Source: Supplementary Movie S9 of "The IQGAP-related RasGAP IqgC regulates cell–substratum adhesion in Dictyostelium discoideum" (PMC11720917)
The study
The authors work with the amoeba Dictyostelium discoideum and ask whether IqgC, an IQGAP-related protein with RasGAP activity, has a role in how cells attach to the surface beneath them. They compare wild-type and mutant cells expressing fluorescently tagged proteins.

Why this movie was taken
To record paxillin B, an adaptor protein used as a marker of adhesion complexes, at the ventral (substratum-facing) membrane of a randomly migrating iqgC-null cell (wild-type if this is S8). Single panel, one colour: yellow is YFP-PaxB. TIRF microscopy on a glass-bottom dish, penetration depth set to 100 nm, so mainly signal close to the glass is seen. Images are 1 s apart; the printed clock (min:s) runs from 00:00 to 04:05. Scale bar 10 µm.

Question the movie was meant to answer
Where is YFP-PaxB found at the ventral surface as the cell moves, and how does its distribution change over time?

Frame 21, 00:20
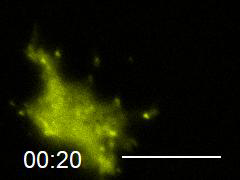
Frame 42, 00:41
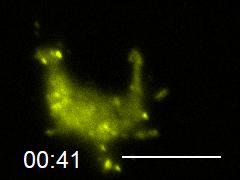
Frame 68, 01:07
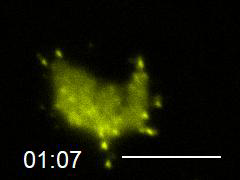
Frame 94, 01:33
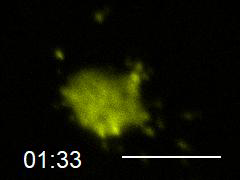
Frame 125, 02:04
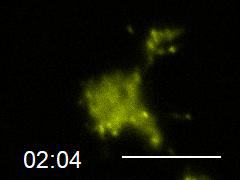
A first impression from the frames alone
One spot on the glass is reused for almost four minutes by successive protrusions. Seen: a PaxB peak returns to, or stays at, nearly the same place on the glass from 00:07 to 04:05. It serves in turn as an outlying contact, a body-edge anchor, the base of the pseudopod lifted off at 02:26-02:28, a sharpened corner under apparent strain around 03:09-03:30, and the base region of the last process at 03:54-04:05. It is weakest around 01:28-01:39 and 03:54. Reported ventral foci last about 1-2 min (PMC12871552). Inference: either one unusually durable complex, or a persistent cue (residual membrane, deposited material, a glass defect, or cortical memory in the cell) that seeds new complexes at the same place.

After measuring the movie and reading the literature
One adhesion spot lasts almost four minutes
In one crawling wild-type amoeba, one paxillin-marked contact with the glass stays within about a third of a micrometre of the same place for about four minutes, fading and brightening as the cell reshapes around it; whether it is one structure or close successors is untested.

This is one site in one cell, and what would settle its nature, bleaching the spot, a second marker or an image of the glass, is not in the movie. The one testable prediction of reuse failed: 16 detected protrusions did not start nearer to old foci than random margin points did, and only two began at this site.

A Dictyostelium cell holds the glass through small paxillin-rich foci that stay put while the cell moves over them. The first reader noticed one place, at the lower right, that seemed to serve for nearly four minutes. That place is real. It is empty in frame 1, brightens beneath a new outlying contact within seconds, and holds a peak in 241 of 243 frames to 04:05. It wanders by about 0.35 µm, less than its own width, while another long-lived focus varies by about 0.1 µm. It is the most persistently occupied site in the movie, 232 of 246 frames against 161, although looser tracking gives another site a 209 s span and splits this one at the focus loss.

Two dim periods might mark replacement. In the first, the spot declines relative to its neighbours from about 01:08 to 01:29, to about a sixth of its earlier ratio. The deepest part, to 01:39, is a loss of focus across the whole field, corrected in one frame. The spot lies within about 0.1 µm before and after, then regains twice its neighbours' contrast. In the second, near 03:46, part of the drop is again focus, but the spot stays weak. It is two-lobed and its centre shifts by about 0.2 µm, so a neighbour may have taken over.

The genotype needed correction: Figure 8b shows this very cell, at about 00:48, labelled wild type. The wild-type mean is 117 s, the iqgC-null mean 51 s, so the spot lasts about twice the relevant mean.

I take it as one durable focus, or tight cluster, that weakened and strengthened. That is inference: PaxB exchanges in seconds in such foci (PMC12505270), so brightness can vary without loss of the structure, but neither this nor any load on the spot was tested here. A cue on the glass is unnecessary but not excluded.

Long-lived stationary PaxB foci are already known (PMC9197732). What remains new is one unusually long example with recovery in place. It was not seen in four other movies, none a fair control: the only one with the same sole marker lasts 121 s and is mutant.

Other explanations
(1) Successive foci on a persistent cue (deposit, glass defect, residual membrane, cortical memory): about 15%. For: strong fall and regrowth; close lobes late. Against: no adequately focused frame without a peak; 16 protrusion bases not enriched near old foci; nothing fluorescent there in frame 1. Non-fluorescent cues are untested.
(2) Neighbouring foci at a cell corner joined by the tracker: about 15%. For: a second focus at (152,118-120) beside the site from f148, at (149,121) by f169-183; two lobes from f213; the linker can hop within 2.5 px. Against: median step 0.23 px. The random-relocation null did not discriminate.
(3) Imaging artefact: accounts for f97-100 and part of f228 only; it does not explain the spot.

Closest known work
Nearest: PMC11720917 (opened): same marker, same cell; reports stationary foci and a wt mean of 117 s. PMC9197732 (opened, passages): its table records PaxB at 'long lived stationary foci' (Bukharova et al. 2005, not opened). PMC12505270 (opened, Results): foci with VinculinB last longer, durations vary widely within one cell, PaxB half-time about 2 s. PMC10983970 (opened, passages): lifetime method that drops puncta in the last frame and tracks that merge or skip, which would exclude this one. PMC12871552 (opened, passages): 1-2 min lifespan. Left as new: one example of about 240 s, about twice the wt mean, with in-place weakening and recovery.

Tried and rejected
Complete gap at 01:28-01:39: rejected, the end is defocus and the peak persists otherwise. Stage drift: about 1 px for another focus. Pre-existing fluorescent debris: nothing there in frame 1. Reuse by protrusions as a rule: not supported, 16 events by coarse automatic detection. Track-relocation null: uninformative. Several reference coordinates in checks missed a focus (near-zero values) and were ignored. The S3 occupancy values are bar or static pixels and were ignored. iqgC-null identity: rejected by Fig 8b. Searches on reuse of adhesion sites or stepping found nothing matching.

